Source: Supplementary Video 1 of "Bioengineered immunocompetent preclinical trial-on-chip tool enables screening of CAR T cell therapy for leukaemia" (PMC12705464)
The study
The authors build a microfluidic chip modelling human leukaemia bone marrow. Human endothelial cells (HUVECs), stromal cells, bone marrow mononuclear cells and Reh B-ALL leukaemia cells are cultured in fibrin gel for about a week, forming perfusable vessels. Anti-CD19 CAR T cells are then infused through the central sinus and followed.

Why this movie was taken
It is part of the live imaging of individual CAR T cells in the chip. It is a single-panel 2D fluorescence time-lapse. Red: T cells (DiD dye). Green: Reh B-ALL leukaemia cells (GFP). Blue: vessels formed by HUVECs (RFP, shown in blue). The methods describe imaging 2–4 days after infusion with a 20× objective, every 5 min for 12 h, and in some experiments every 30 s for 4 h; which applies here is not stated. No clock or scale bar is visible. The first and last frames show nearly the same scene with different sharpness, so the file may repeat the sequence in a second rendering; this is unsure.

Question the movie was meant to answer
How do the CAR T cells behave over time, and where are they relative to the vessels?

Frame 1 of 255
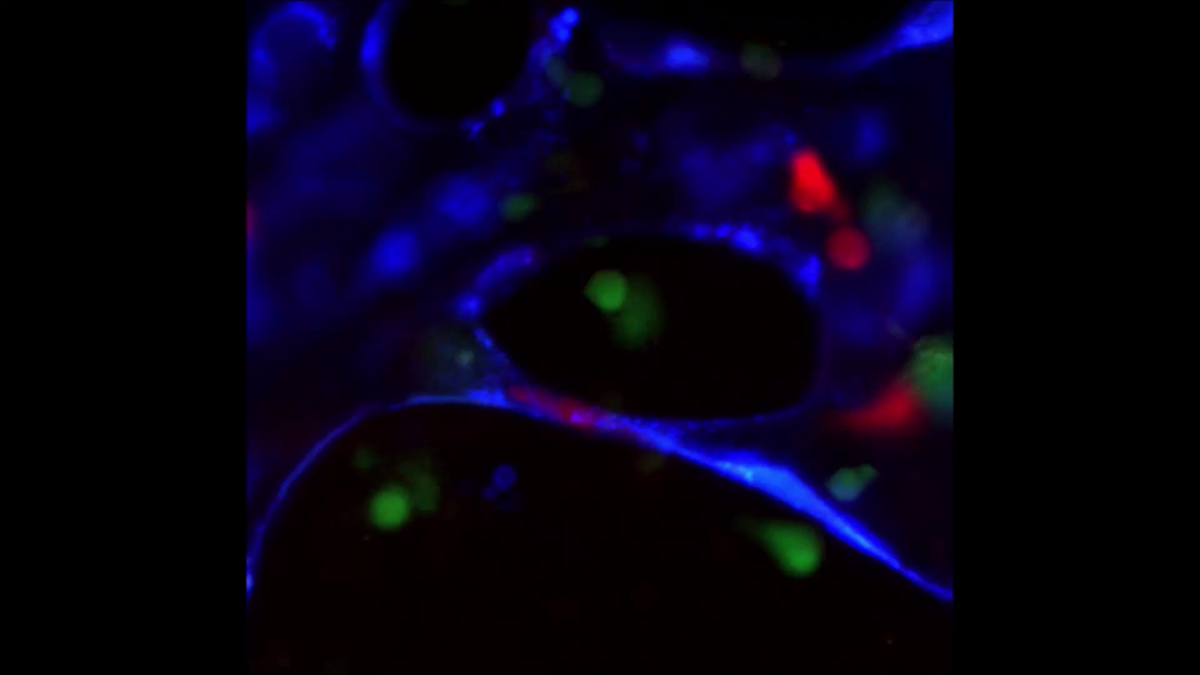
The HUVECs have built hollow, perfusable vessels in fibrin: their RFP marks thin walls around dark lumens, including an oval vessel separated from a much larger one by a narrow strip of wall and matrix. The surrounding niche also holds stromal and marrow cells, which carry no label and go unseen. Infused CAR T cells must stick to the endothelium, cross it and crawl through the matrix to reach Reh cells. In other work, CAR binding to CD19 makes a T cell stop, form a synapse and release perforin and granzymes, then often detach and search again. The movie tests how these T cells move, and where, relative to the vessels.

Most DiD-labelled T cells here already appear to be outside the lumens, so they have probably extravasated. Two sit close together beside the oval vessel, one elongated, as in a polarised, migrating cell, and one round. A third tapers away from a GFP-positive leukaemia cell it seems to touch, though one plane cannot prove contact. A fourth lies stretched along the strip between the two vessels, either crawling along the wall or squeezing through it. Leukaemia cells occupy the matrix and also appear within the lumen outlines, mostly rounded and still GFP-bright, so no killing can be inferred yet.

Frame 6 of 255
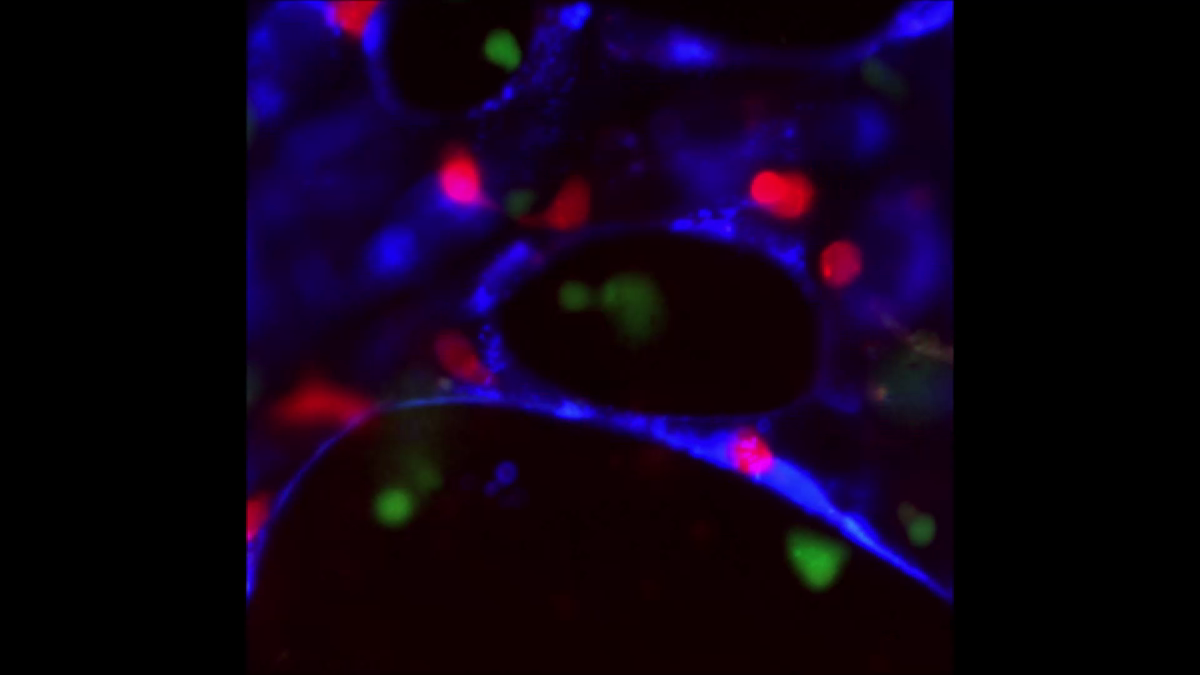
The CAR T cells occupy the perivascular matrix in a quite different arrangement from the opening scene, while the vessels stay almost fixed. Nearly every DiD-positive cell is elsewhere, all in one step, so this is probably a cut between distant times rather than fast patrolling. I therefore infer no speed, and no loss of the T cell–leukaemia contact, from comparing the two scenes.

Most T cells here lie around the oval vessel and along the outer walls of its neighbours. Some are tapered or trail a thin tail, the shape of a polarised, crawling cell; others are round, so motility probably varies. An elongated one lies against the large vessel's outer face. A compact one overlaps the endothelium shared by the oval and large vessels, but whether it lies on, under or within the wall is unclear. No T cell is clearly inside a lumen.

Reh cells sit both outside the vessels and within three lumen outlines, including a bright one near the wall of the upper-left vessel. A dim Reh cell lies between two T cells above the oval vessel; its weak GFP may mean only that it is out of focus.

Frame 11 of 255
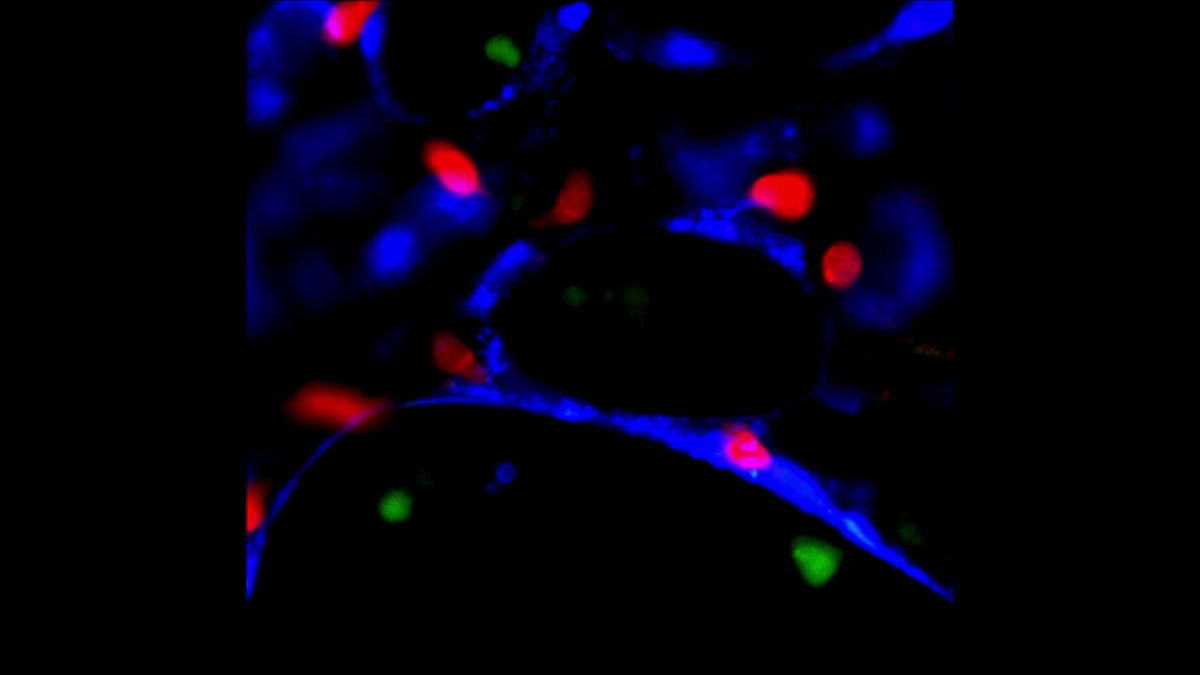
The CAR T cells are making small shape-driven moves beside vessels that stay fixed. The T cell above and left of the oval vessel has drawn in the thin tail that pointed toward the dim leukaemia cell and shifted away from it, as a crawling cell does when actomyosin contraction pulls in its rear. The elongated T cell by the large vessel slid slightly along its long axis, its tapered end overlapping the endothelium further; this could be probing or crossing over it at another depth, and no passage into the lumen is shown. The round T cell and the one overlapping the shared wall hardly moved.

All the change came in one step, each shift well under a cell length. That is far less than the jump from the opening scene and fits with that jump having been a cut rather than migration.

The brighter Reh cells kept their places and shapes. The others faded together with the background haze as the image processing changed, so this fading is not evidence of killing.

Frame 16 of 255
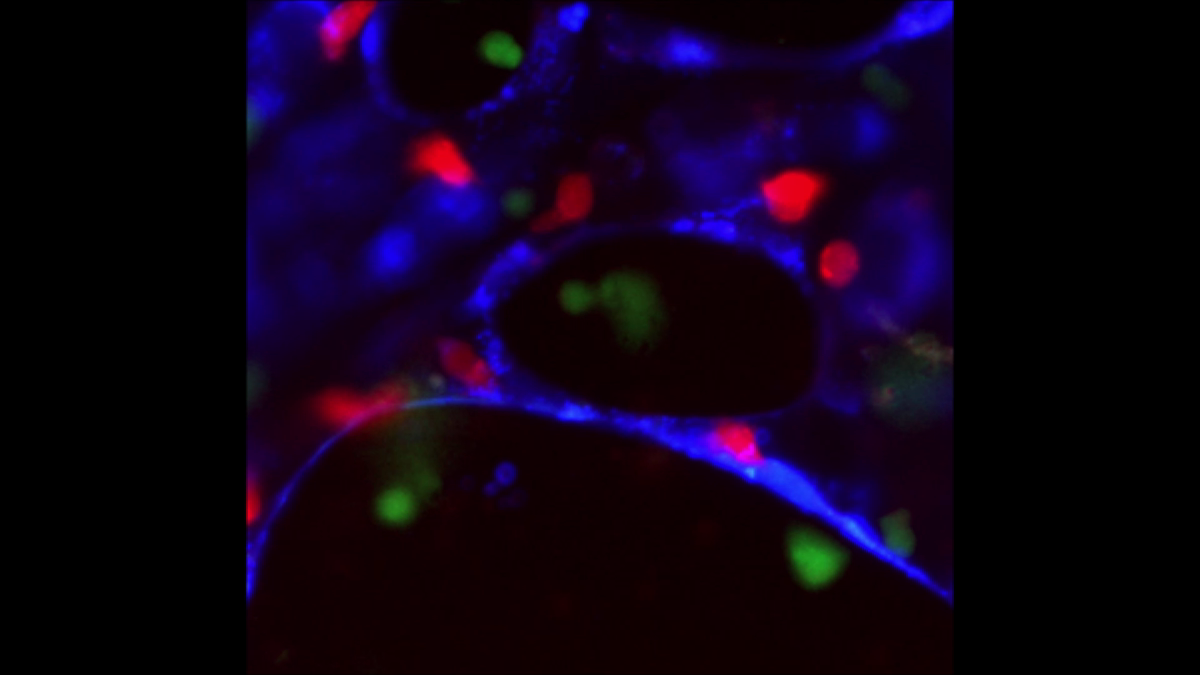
The CAR T cells keep creeping along and between the vessels, each by less than a cell length, while the endothelium stays put. The elongated T cell beside the large vessel has moved forward and stretched its leading end along the outer face of the wall. This favours crawling along the endothelium over entering the lumen, with the vessel surface or surrounding matrix probably guiding it. The T cell in the shared wall has shifted slightly along that strip. The one at the oval vessel's upper right has drawn away from the endothelial process it overlapped, and another, further left, has broadened at one end while its opposite tip stays narrow, as in polarised crawling. The round T cell remains still.

The faint Reh cells are visible again, including the pair within the oval lumen, now that the background haze is back. They were therefore not killed, and the stillness of those within lumens argues against strong flow. One leukaemia cell is not still: the small Reh cell outside the large vessel has lengthened and come over half its own diameter nearer the wall, so it is probably crawling too.

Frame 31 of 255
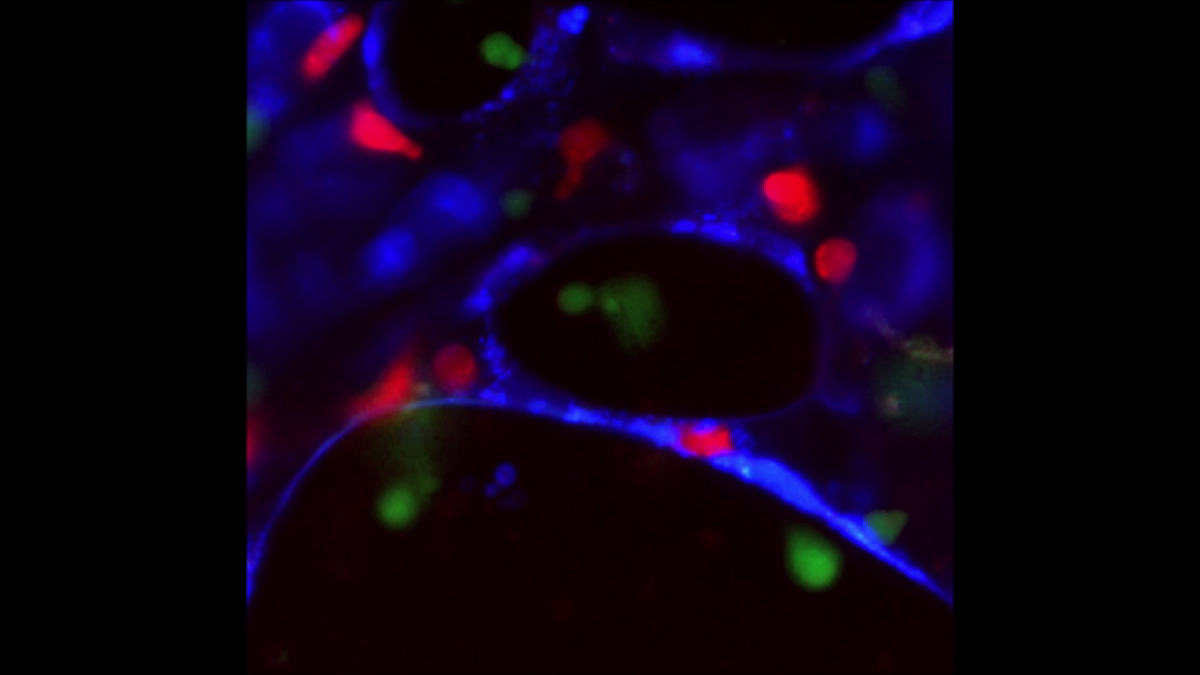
The CAR T cells are now crawling persistently, each on its own course, which suggests search rather than a shared chemotactic pull. Two above the oval vessel travelled up to about a body length away from it and from the dim Reh cell between them, trailing narrow tails (uropods) that actomyosin contraction probably drags along. The T cell between the lumens flattened and slid along that strip without entering either vessel, as if confined there.

The elongated T cell swung its front off the large vessel's wall into the matrix, so the wall guidance I suggested was at most temporary. Its neighbour pulled back from the endothelium and rounded up early, then paused. The T cell at the oval vessel's upper right pushed out a protrusion and withdrew it, probably probing, while the round T cell stayed put.

One Reh cell outside the large vessel became angular and shifted toward the wall, so leukaemia cells are not all immobile. None visibly died.

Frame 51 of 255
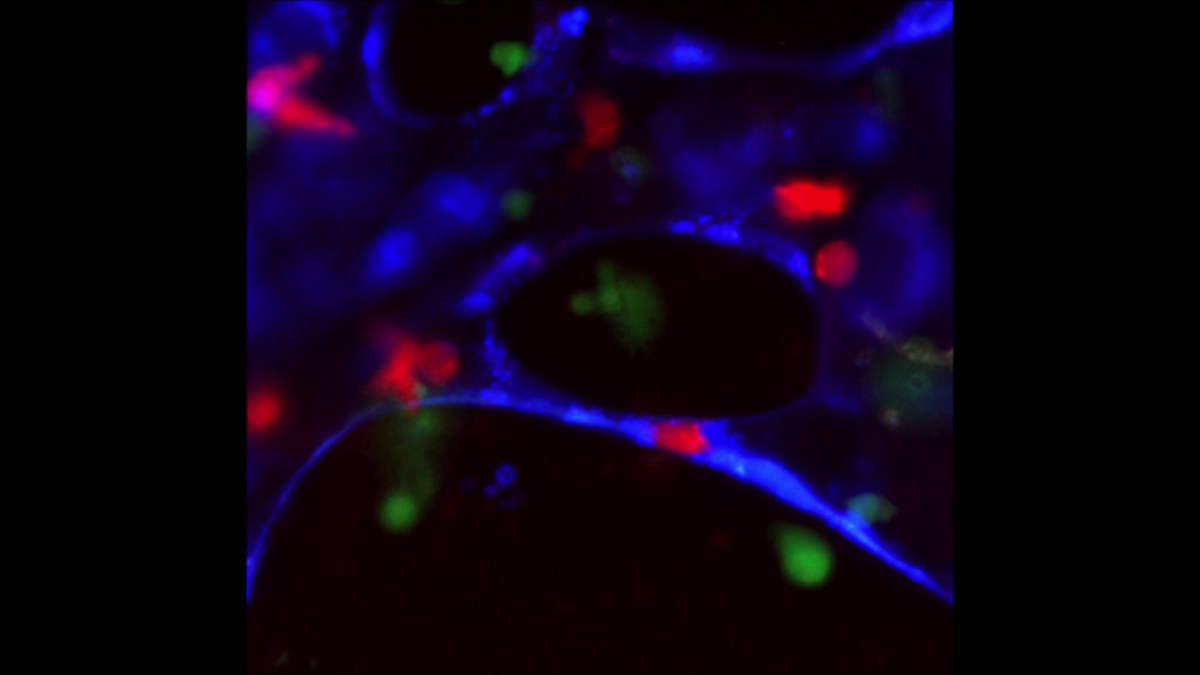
The CAR T cells are now meeting each other as they crawl, so my "each on its own course" was too simple. The two elongated cells near the upper-left vessel converged head-first, their narrow tails still trailing, until their fronts overlapped each other and a patch of endothelial RFP. A shared gap in the matrix, a vessel surface or a local cue could have steered both there; one plane cannot decide.

By the large vessel, the elongated T cell stayed nearly still, then late in the interval turned irregular and spread against the round T cell, which edged toward it. The T cell between the lumens kept sliding along its strip, and the one above the oval vessel's upper right stretched out and moved outward.

Leukaemia cells move too. The Reh cell lying in the upper-left vessel, against its wall, has put a dim process into the endothelial RFP beside it, probably the start of a crossing. The one outside the large vessel rounded up, then flattened along the wall. In the oval lumen, the small Reh cell's round profile shrank while a lobe rose beside it. With no T cell visible there, reshaping or a change of depth is likelier than CAR T killing.

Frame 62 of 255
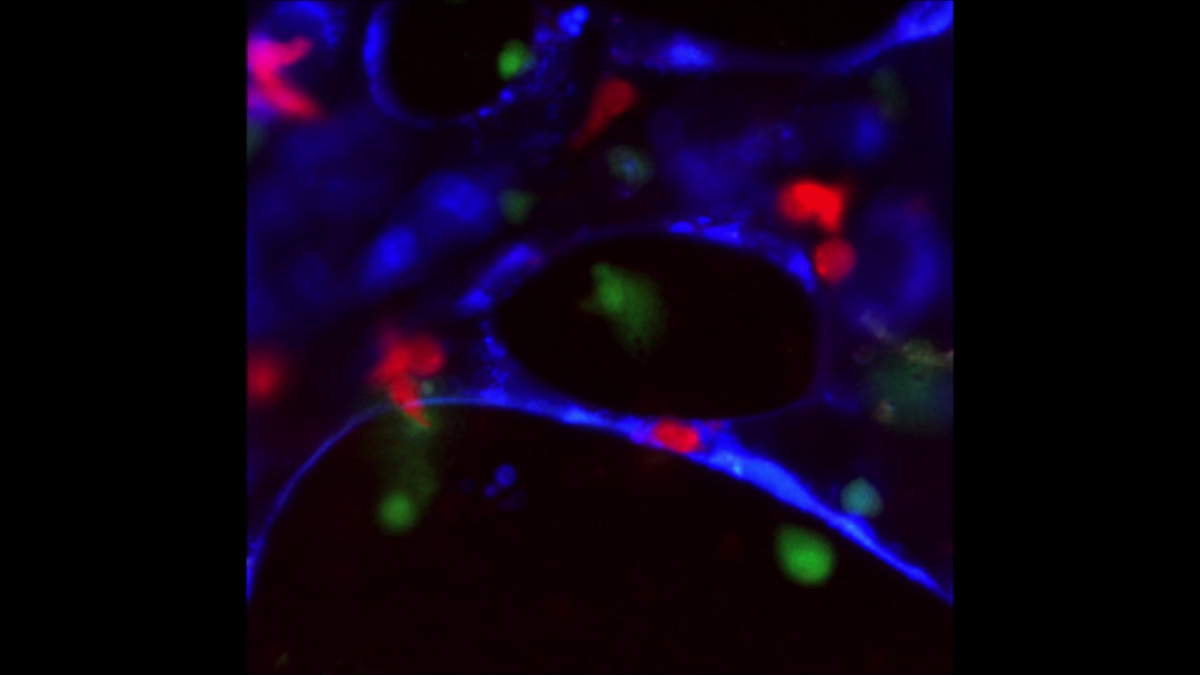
The CAR T cell pressed against the round T cell is now pushing a narrow protrusion across the large vessel's endothelial line, reopening the possibility of wall crossing that I had played down. Its DiD-positive tip advanced steadily until it overlapped the lumen outline and the blurred GFP there, while the cell's body stayed outside. This is probably an actin-driven probe toward a leukaemia cell, or the start of passage back into the vessel. It could also be passing over the wall at another depth, so neither contact nor crossing is proven.

At the oval vessel's upper right, the T cell extended a spike outward, then replaced it with one reaching the round neighbour, as in a cell sampling directions. The T cell above the oval vessel moved further away with a long tail, and the converged pair drifted on together. The T cell between the lumens barely moved.

The Reh cell outside the large vessel rounded up again, and the side lobe in the oval lumen shrank while the upper one thickened. With GFP retained, this looks like reshaping, not death.

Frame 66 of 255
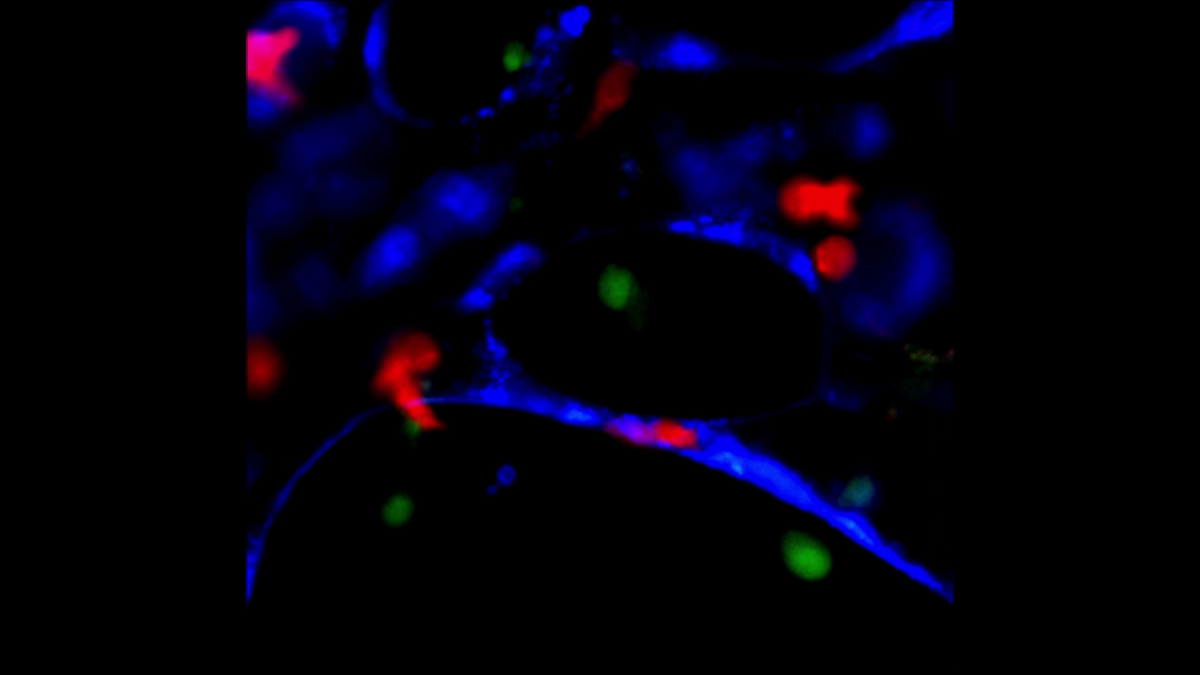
The CAR T cell at the large vessel is driving its protrusion further across the endothelial line. The part beyond the line is now longer and thicker, and its tip bends along the lumen side, while the body stays outside against the round T cell. A widening front behind a narrow tip suits actin-driven entry better than a brief probe, so reverse transmigration is more plausible, though passage above or below the wall remains possible. A small GFP patch persists under the tip, without proof of contact.

The T cell between the lumens has extended a fainter process along the strip, overlapping endothelial RFP, so it is probably threading through or beneath the wall. At the oval vessel's upper right, the T cell withdrew the arm touching its round neighbour and forked outward, so that contact was brief. The one above advanced toward the upper vessel's endothelium.

Dim Reh cells faded with the background haze, which is no sign of killing. The oval-lumen lobe faded too, so my earlier "reshaping" may have been partly out-of-focus light.

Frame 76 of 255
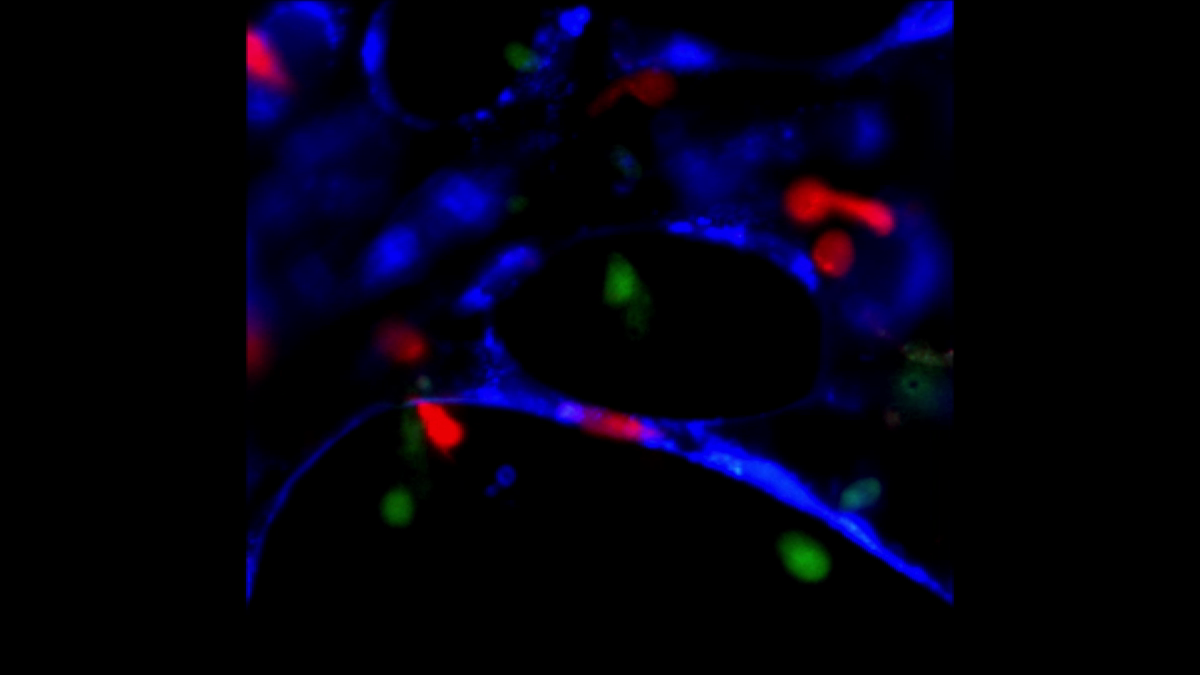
The CAR T cell at the large vessel has passed its bulk beyond the endothelial line, strongly favouring reverse transmigration into the lumen. First its mass was shared across the line as it pulled away from the round T cell; then its broad front lay on the lumen side, with only a narrow rear at the wall. Squeezing through a small gap, probably by actin pushing in front and myosin contraction behind, would give this sequence, and the endothelial line stayed intact. Passage above or below the wall is less likely but not excluded. Its front veered away from the faint GFP streak beside it, so pursuit of a leukaemia cell looks less likely.

The T cell between the lumens flowed into its earlier process, leaving a small dark pocket within the RFP, consistent with threading through the wall. At the oval vessel's upper right, one fork arm won, stretching into a dumbbell toward the next vessel. The upper T cell turned along the endothelium. The brighter Reh cells keep their GFP, so no killing is visible.

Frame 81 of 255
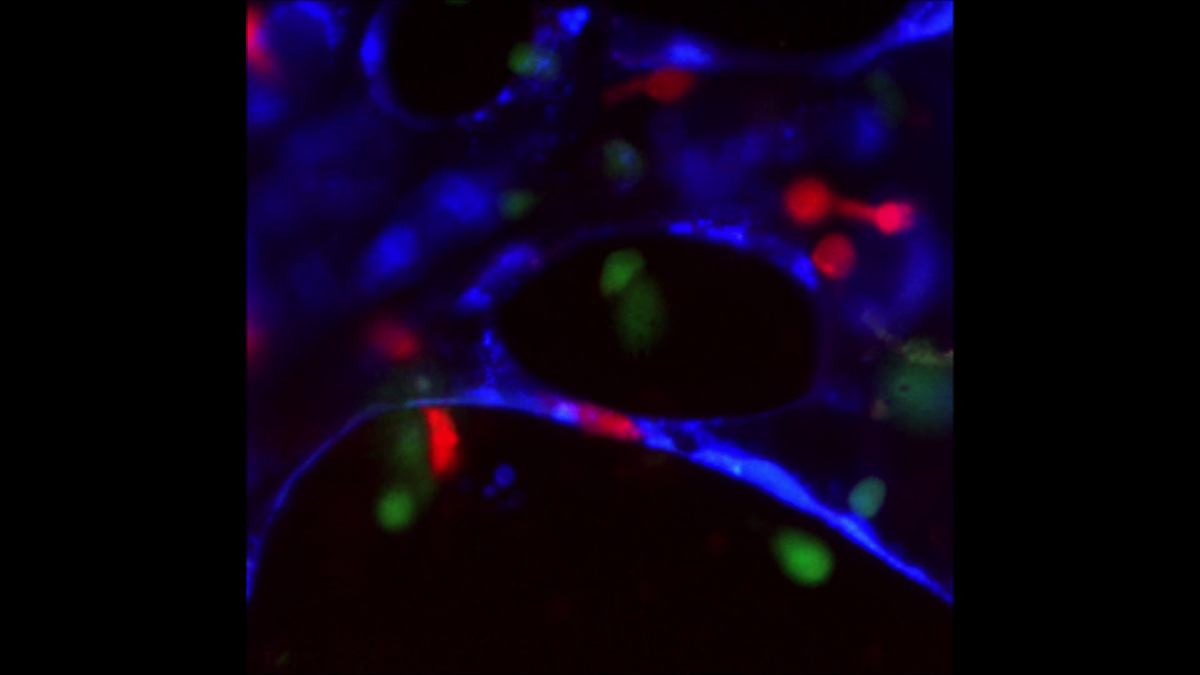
The CAR T cell at the large vessel now lies almost wholly on the lumen side, with its blunt rear abutting the endothelium and no tail left outside, further supporting reverse transmigration in this plane. Its front has swung back, so the cell stands lengthwise against the blurred GFP beside it. I took its veering away too far: it may be sampling a leukaemia cell there, but the GFP is out of focus and a synapse cannot be shown.

At the oval vessel's upper right, the dumbbell T cell has gathered more mass into its leading bulb, which overlaps the next vessel's RFP, while its neck thinned. This suggests squeezing through a tight gap in matrix or wall, the rear bulb probably still holding the nucleus. The upper T cell crept on along its endothelium; the one in the shared wall barely moved.

With the background haze back, dim Reh cells reappear, so their fading was a processing effect, not killing. The returned haze also shows the Reh cell of the upper-left vessel straddling its wall: one lobe is in the lumen and a dimmer one lies within the endothelial RFP, with no T cell touching it. It may be crossing out, or may overlap the wall in depth. The small Reh cell outside the large vessel became more upright.

